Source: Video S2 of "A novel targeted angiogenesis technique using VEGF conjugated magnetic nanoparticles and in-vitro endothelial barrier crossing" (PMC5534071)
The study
The author couples vascular endothelial growth factor (VEGF) to magnetic nanoparticles of about 200 nm and tests in culture how human umbilical vein endothelial cells (HUVEC) respond to them.

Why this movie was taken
It is one of four conditions (particles in the lower gel, the upper gel, both, or none). HUVEC spheroids lie between two collagen hydrogel layers in a microfluidic chip, with nutrient medium on top; here the VEGF particles are in the upper gel. Single panel: a tilted 3D view of a confocal z-stack, apparently bright field merged with green fluorescence. The particles were fluorescently tagged, but the paper does not clearly say what the green reports. Printed calibration: 0.41 µm per pixel in x and y, 10 µm in z; volume 408.60 x 409.41 x 200 µm. The axes are drawn at lower left; which end of z is the upper gel is not marked. No clock; the methods give pictures every 30 min for 5 h, but this does not clearly match the roughly 25 distinct frames.

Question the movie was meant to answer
Do the spheroids change shape or extend cells over time with particles in the upper gel, and if so, in which direction?

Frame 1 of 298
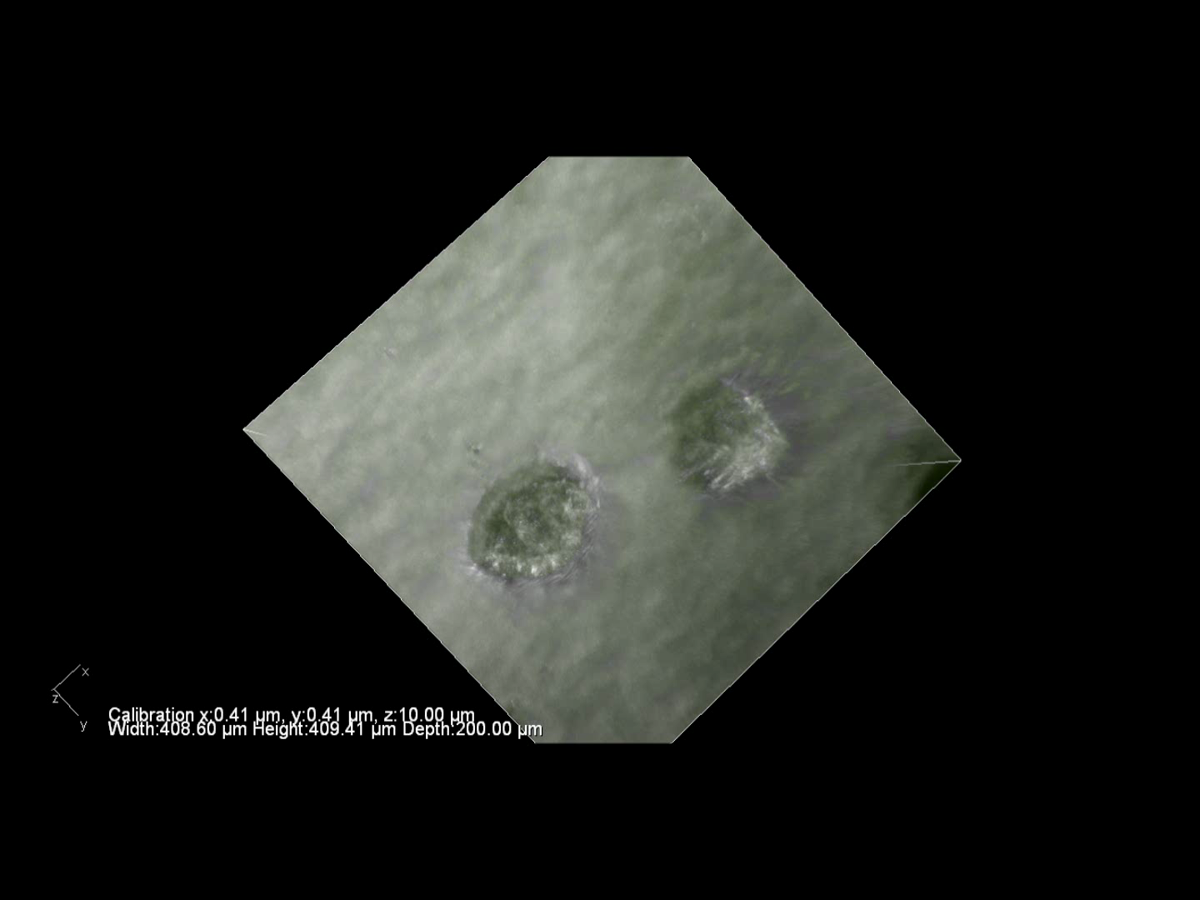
Two spheroids of human endothelial cells sit in collagen, each a compact ball roughly 100 µm across. VE-cadherin junctions normally hold such cells together, while integrins on the outer cells grip the surrounding collagen. In other endothelial work, VEGF binding to VEGFR2 loosens those junctions, drives actin-rich protrusions and collagen-cutting proteases, and selects tip cells that lead sprouts, with Dll4–Notch signalling holding back their neighbours. Tip cells can read a VEGF gradient, and matrix-held VEGF tends to guide them more locally than freely diffusing factor.

Here the VEGF is carried on particles in the upper gel only, so the experiment asks whether one-sided presentation makes the cells extend toward that side. Medium also lies above, so an upward bias could partly reflect nutrients or serum factors.

At the start both spheroids are still cohesive: their outlines are rounded, and neither sends a long sprout or a detached cell into the open gel. Their margins carry a short, fine fringe, uneven around each ball, which could be small protrusions, collagen fibres pulled taut by the cells, or streaking from the coarse 10 µm z-steps. The diffuse fluorescence across the gel cannot be assigned to particles or cells, so it does not yet locate the VEGF.

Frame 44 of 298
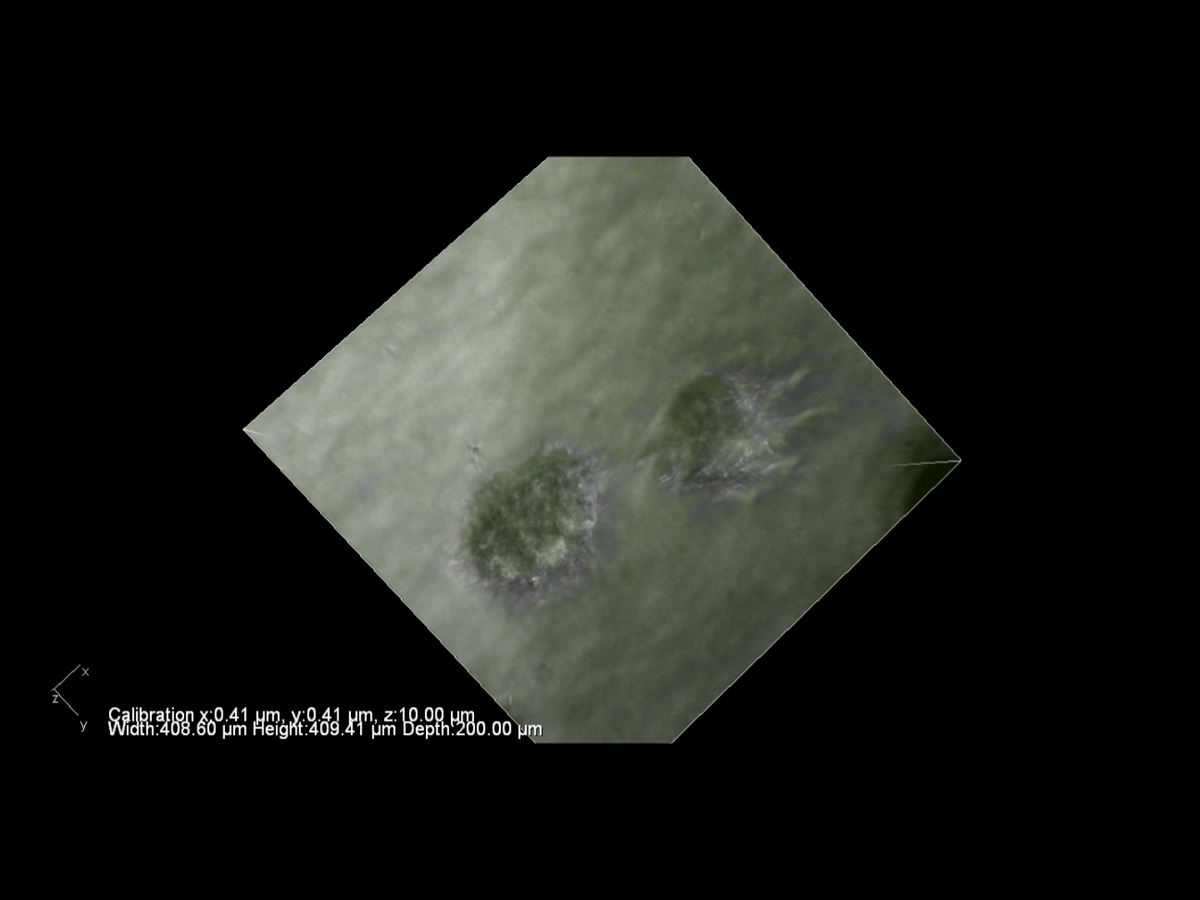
The outer endothelial cells have begun to invade or pull on the collagen, and the two spheroids respond unequally. The spheroid farther from the gel's specks loses its rounded outline: on the side away from its neighbour the short fringe becomes longer, separate streaks reaching into the gel, while a blunter point forms on the side facing the neighbour. The other spheroid stays compact, but its margin roughens and its fringe spreads slightly. Nearby specks hardly move, so sideways drift of the gel is an unlikely cause, though a change in focal depth is not excluded.

Growth of the fringe makes fixed z-step streaking a poorer explanation than I first allowed. Probably actin-driven protrusions grip collagen through integrins, and actomyosin pulls its fibres taut; cells and fibres cannot be separated here. VEGFR2 signalling could promote this, but freshly embedded spheroids may also spread without it. The visible bias is mostly sideways, so it does not yet show growth toward the VEGF layer.

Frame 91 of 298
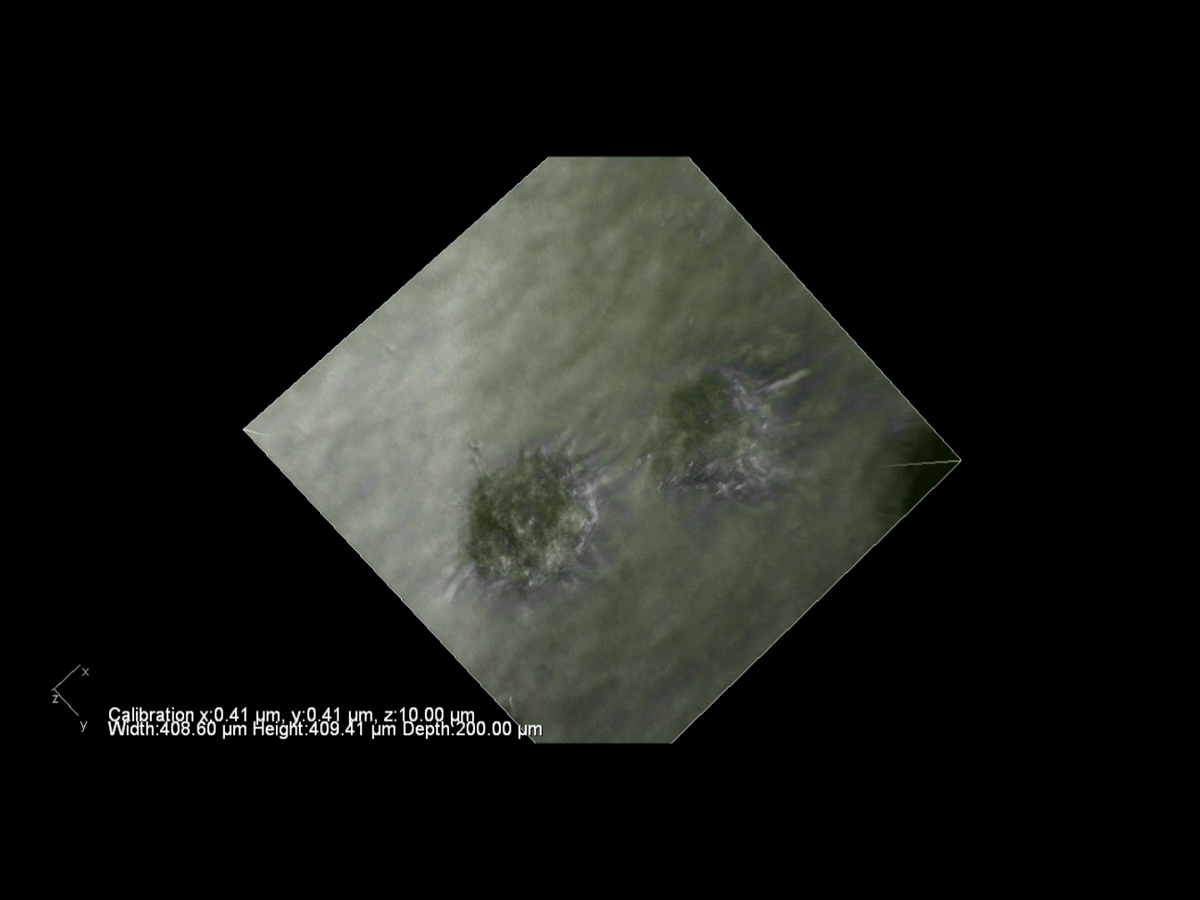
The second spheroid has now joined the response, so the inequality I described earlier looks more like a delay than a lasting difference. Its margin, only roughened before, now bears separate radial spikes, roughly 10 to 25 µm long, on its outer side as well as toward its neighbour. The spikes appear in a single recording step, probably 30 min, while the dense core remains cohesive, so the movie cannot show how fast each one grew. Outer cells are probably extending actin-rich protrusions and testing the collagen through integrins, though tensed fibres would look similar.

The first spheroid is remodelling its protrusions: one outward streak straightens and stands out, while others beside it fade. That fits unstable extensions retracting as a better-anchored one persists, or some leaving focus; it does not demonstrate tip-cell selection. Faint streaks in the gap may be collagen aligned by traction from both spheroids, but no cell bridge is clear.

Spikes pointing several ways suggest general activation of the surface cells, and give no evidence yet of guidance toward the VEGF layer.

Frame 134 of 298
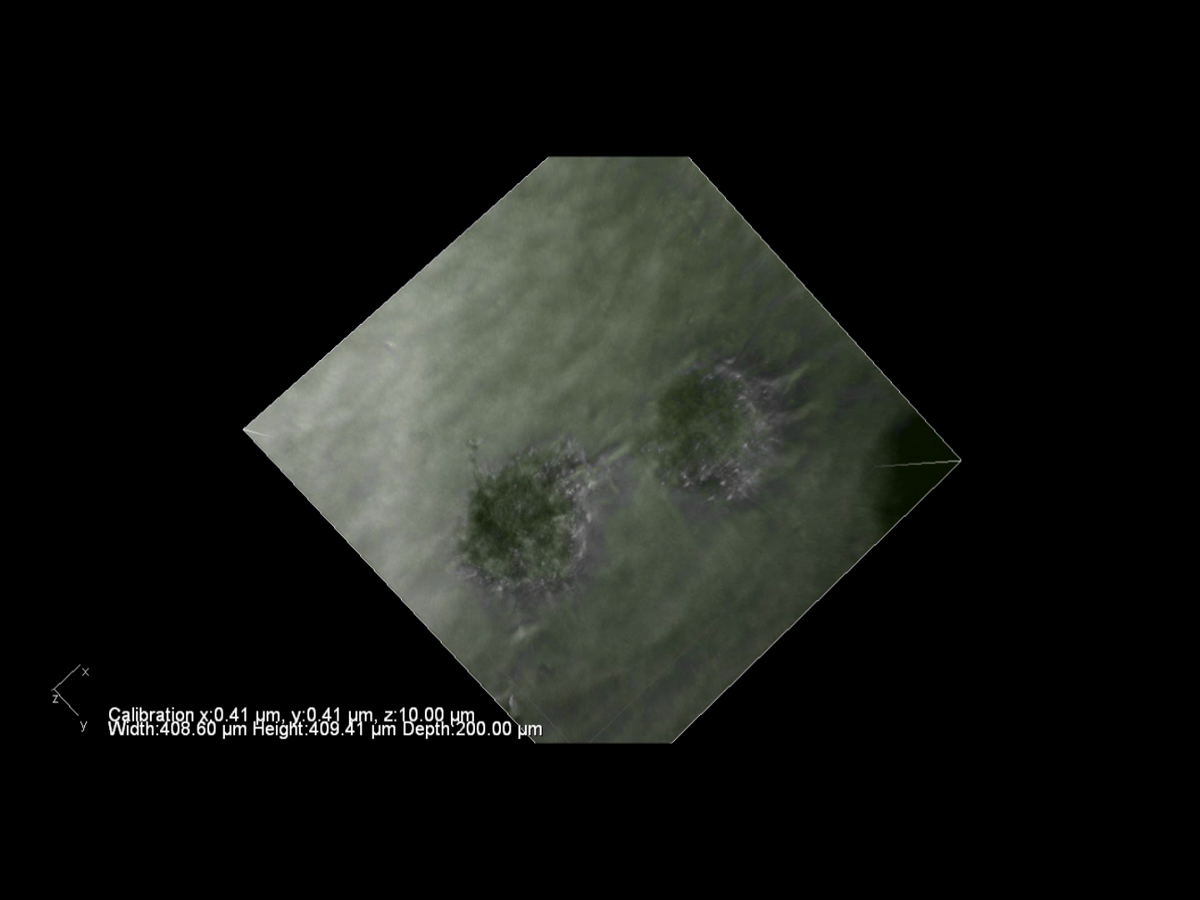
The endothelial cells now concentrate their reach on the gap between the spheroids. The faint streaks noted earlier sharpen into a strand about 40 to 50 µm long, running from the second spheroid most of the way to the first. This strengthens the case for traction between the two: in other collagen cultures, contractile cell clusters align the fibres between them, and cells then extend along those tracks. The strand could be tensed collagen, a protrusion or both, and a continuous cell bridge is not established.

Elsewhere many spikes shorten or fade, including the first spheroid's prominent outward streak, so that extension was less persistent than I suggested. Its margin breaks into small refractile flecks, perhaps rounded cell edges or blebs after retraction. Because texture also changes within both cores, a shift in focal depth could contribute.

A new streak lies beyond the second spheroid's opposite side, but its link to the spheroid is unclear. The strongest bias is toward the neighbour, which paired traction explains without a VEGF gradient.

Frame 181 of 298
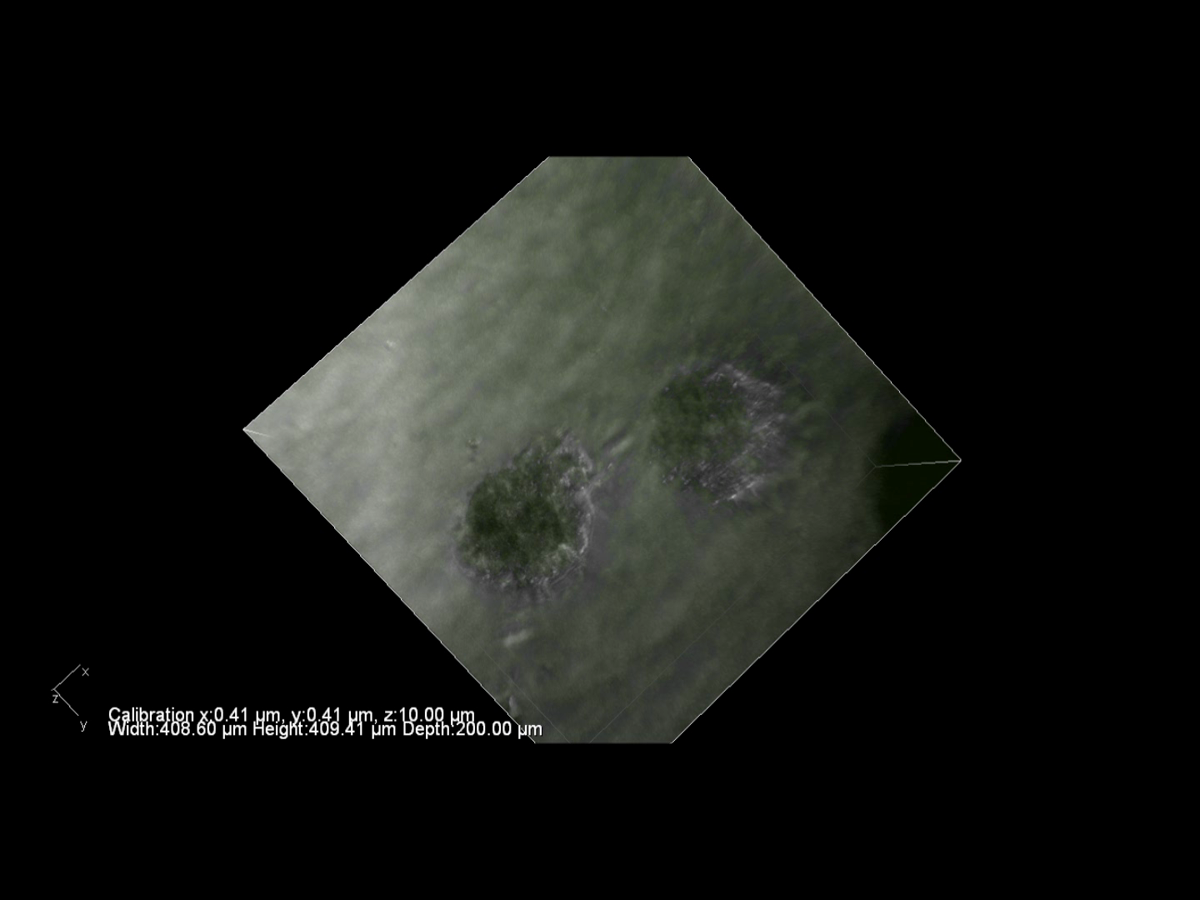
The endothelial cells pull back many thin extensions, while two elongated bodies move away from the second spheroid. In the gap, the strand parts visibly from that spheroid's margin, but what remains is sharper than before. It keeps its length of roughly 25 µm and sits about 5 µm closer to the first spheroid. This fits an elongated cell moving along a collagen track toward the neighbour; a tensed collagen bundle slipping or sharpening in focus would look similar.

On the opposite side, the unconnected streak also shifts outward by several micrometres. Nearby specks move only a micrometre or two, so bulk sideways drift does not explain two shifts in nearly opposite directions. Neither body has a visible nucleus or label, so calling them cells remains a guess.

Nearer the spheroids, the margins look more cohesive. In the second spheroid, scattered flecks toward its neighbour give way to a nearly continuous refractile border around a blunt lobe, where surface cells are probably shortening and spreading together. The first spheroid's outward streaks fade to a short, dense fringe. All this appears in one recording step, probably 30 min, so it gives no rate within the step. No bias toward the VEGF layer is evident.

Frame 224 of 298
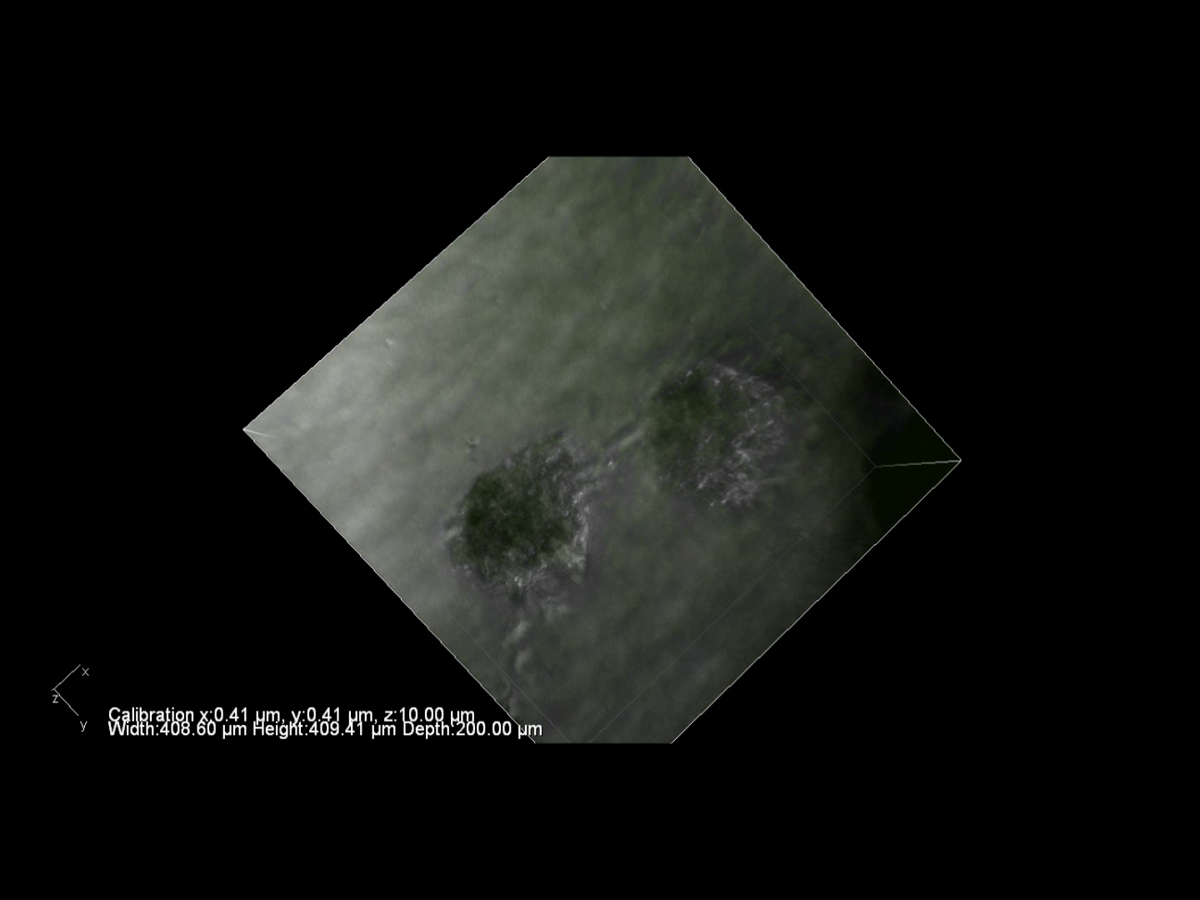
The endothelial cells send their clearest advance away from both spheroids' neighbour axis and along it at once. On the second spheroid's opposite side, the unconnected streak's outer end moves about 20 µm farther into the gel over two recording steps, probably an hour, and the streak becomes two segments in line. A ragged tuft forms on the spheroid margin behind them, but a continuous link is not clear. An elongated cell leading others outward would produce this order, though collagen drawn taut in front of the tuft is possible.

In the gap, the isolated body keeps to its line and extends roughly 10 µm more toward the first spheroid, nearly reaching it. A fainter tail points back to the second spheroid, with small refractile flecks beside it. Continued movement in one direction favours a cell following a collagen track over a fibre simply tightening and slackening.

The second spheroid's smooth border was only a passing state: around the lobe it breaks into streaks and flecks, probably as surface cells loosen or their edges become active. The first spheroid's flecks spread inward as its dark core narrows, perhaps from surface cells rearranging or a shift in depth. No outgrowth toward the VEGF layer can be identified.

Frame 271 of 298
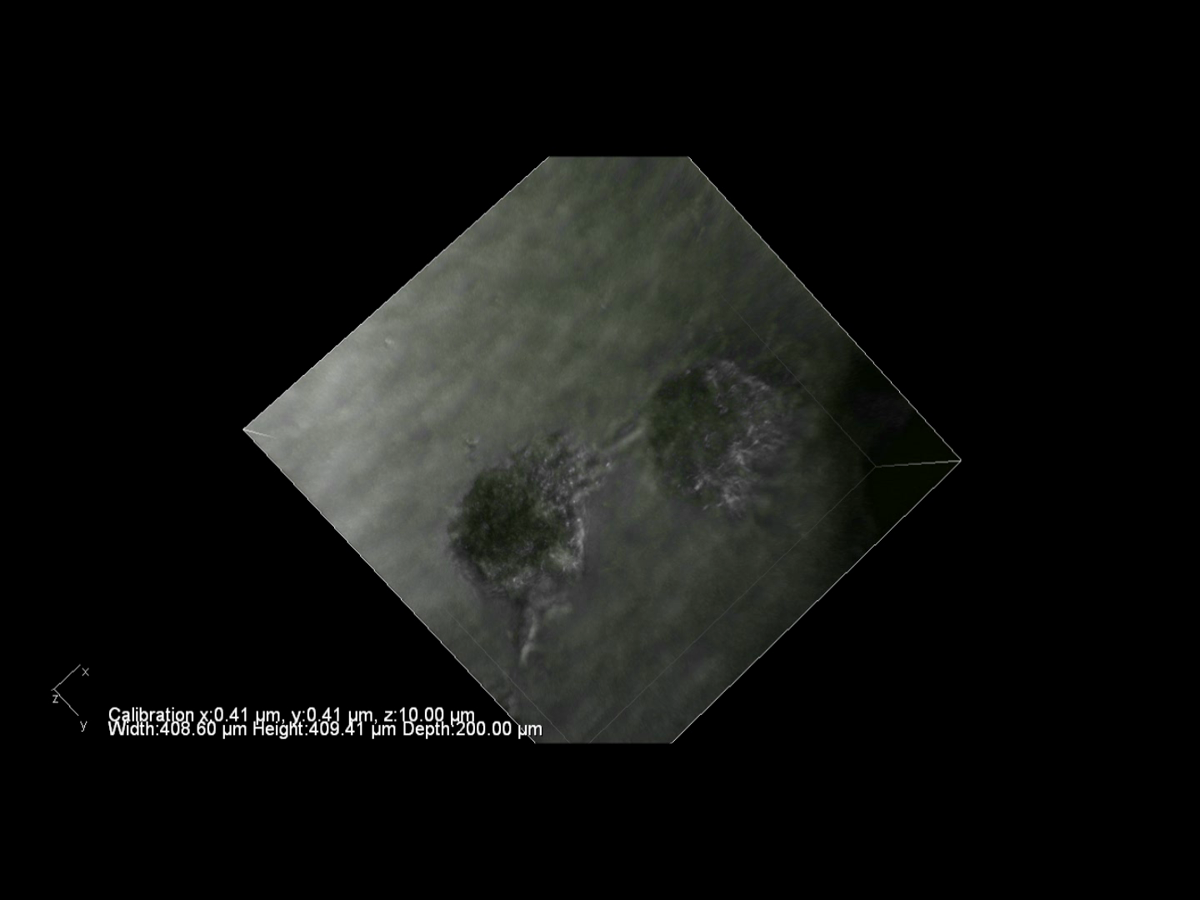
The second spheroid now appears physically joined to the streak on its opposite side. The tuft and the bent streak merge into one tapering process about 50 µm long, broad at the spheroid margin and narrow outward. I called this streak unconnected; it is now better explained as an endothelial extension, or cells following a taut collagen bundle. Its outer end does not advance in this step, so cells behind probably close up with the leading body while actomyosin tension straightens the line.

On the side facing the neighbour, refractile flecks fill the lobe as the dark core contracts, and the lobe's tip closes on the gap strand. Surface cells are probably loosening and moving outward along that track, though a cell bridge remains unproven. The first spheroid keeps a fine outer fringe.

These changes appear in a single recording step, so their speed within it is unknown, and a focal shift could contribute. The process and strand point in nearly opposite lateral directions, consistent with two traction axes; growth toward the VEGF layer remains unshown.

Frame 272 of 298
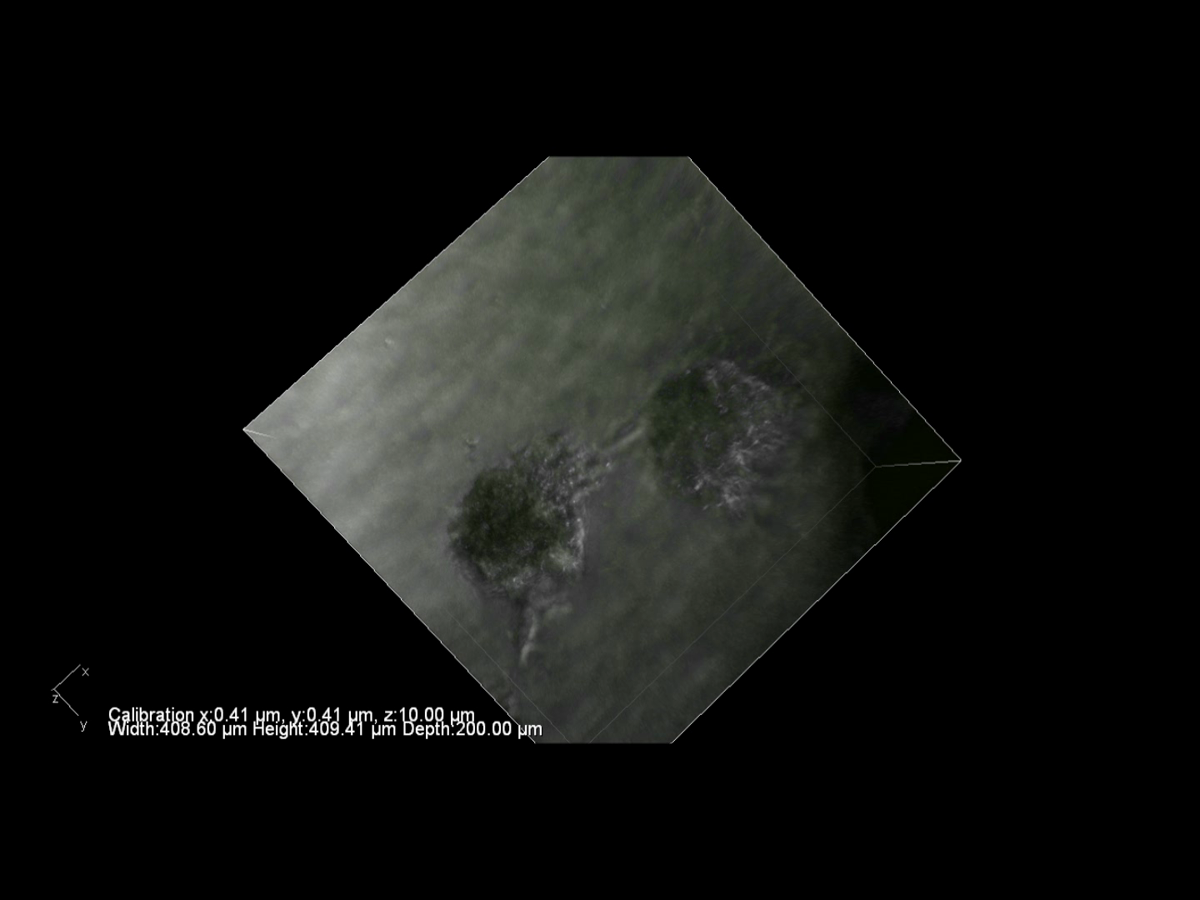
The endothelial cells show no movement over this single frame step, because both frames repeat the same recorded image. The second spheroid keeps its tapering process and its flecked lobe, the strand in the gap holds its line, and the first spheroid keeps its fringe. The stillness therefore says nothing about whether the extensions are anchored or whether actomyosin tension has reached a balance.

The faint, diffuse difference in fluorescence across the gel comes from video encoding, so it gives no sign of particles moving, VEGF being released or cells taking particles up. The question of growth toward the VEGF layer is unchanged.

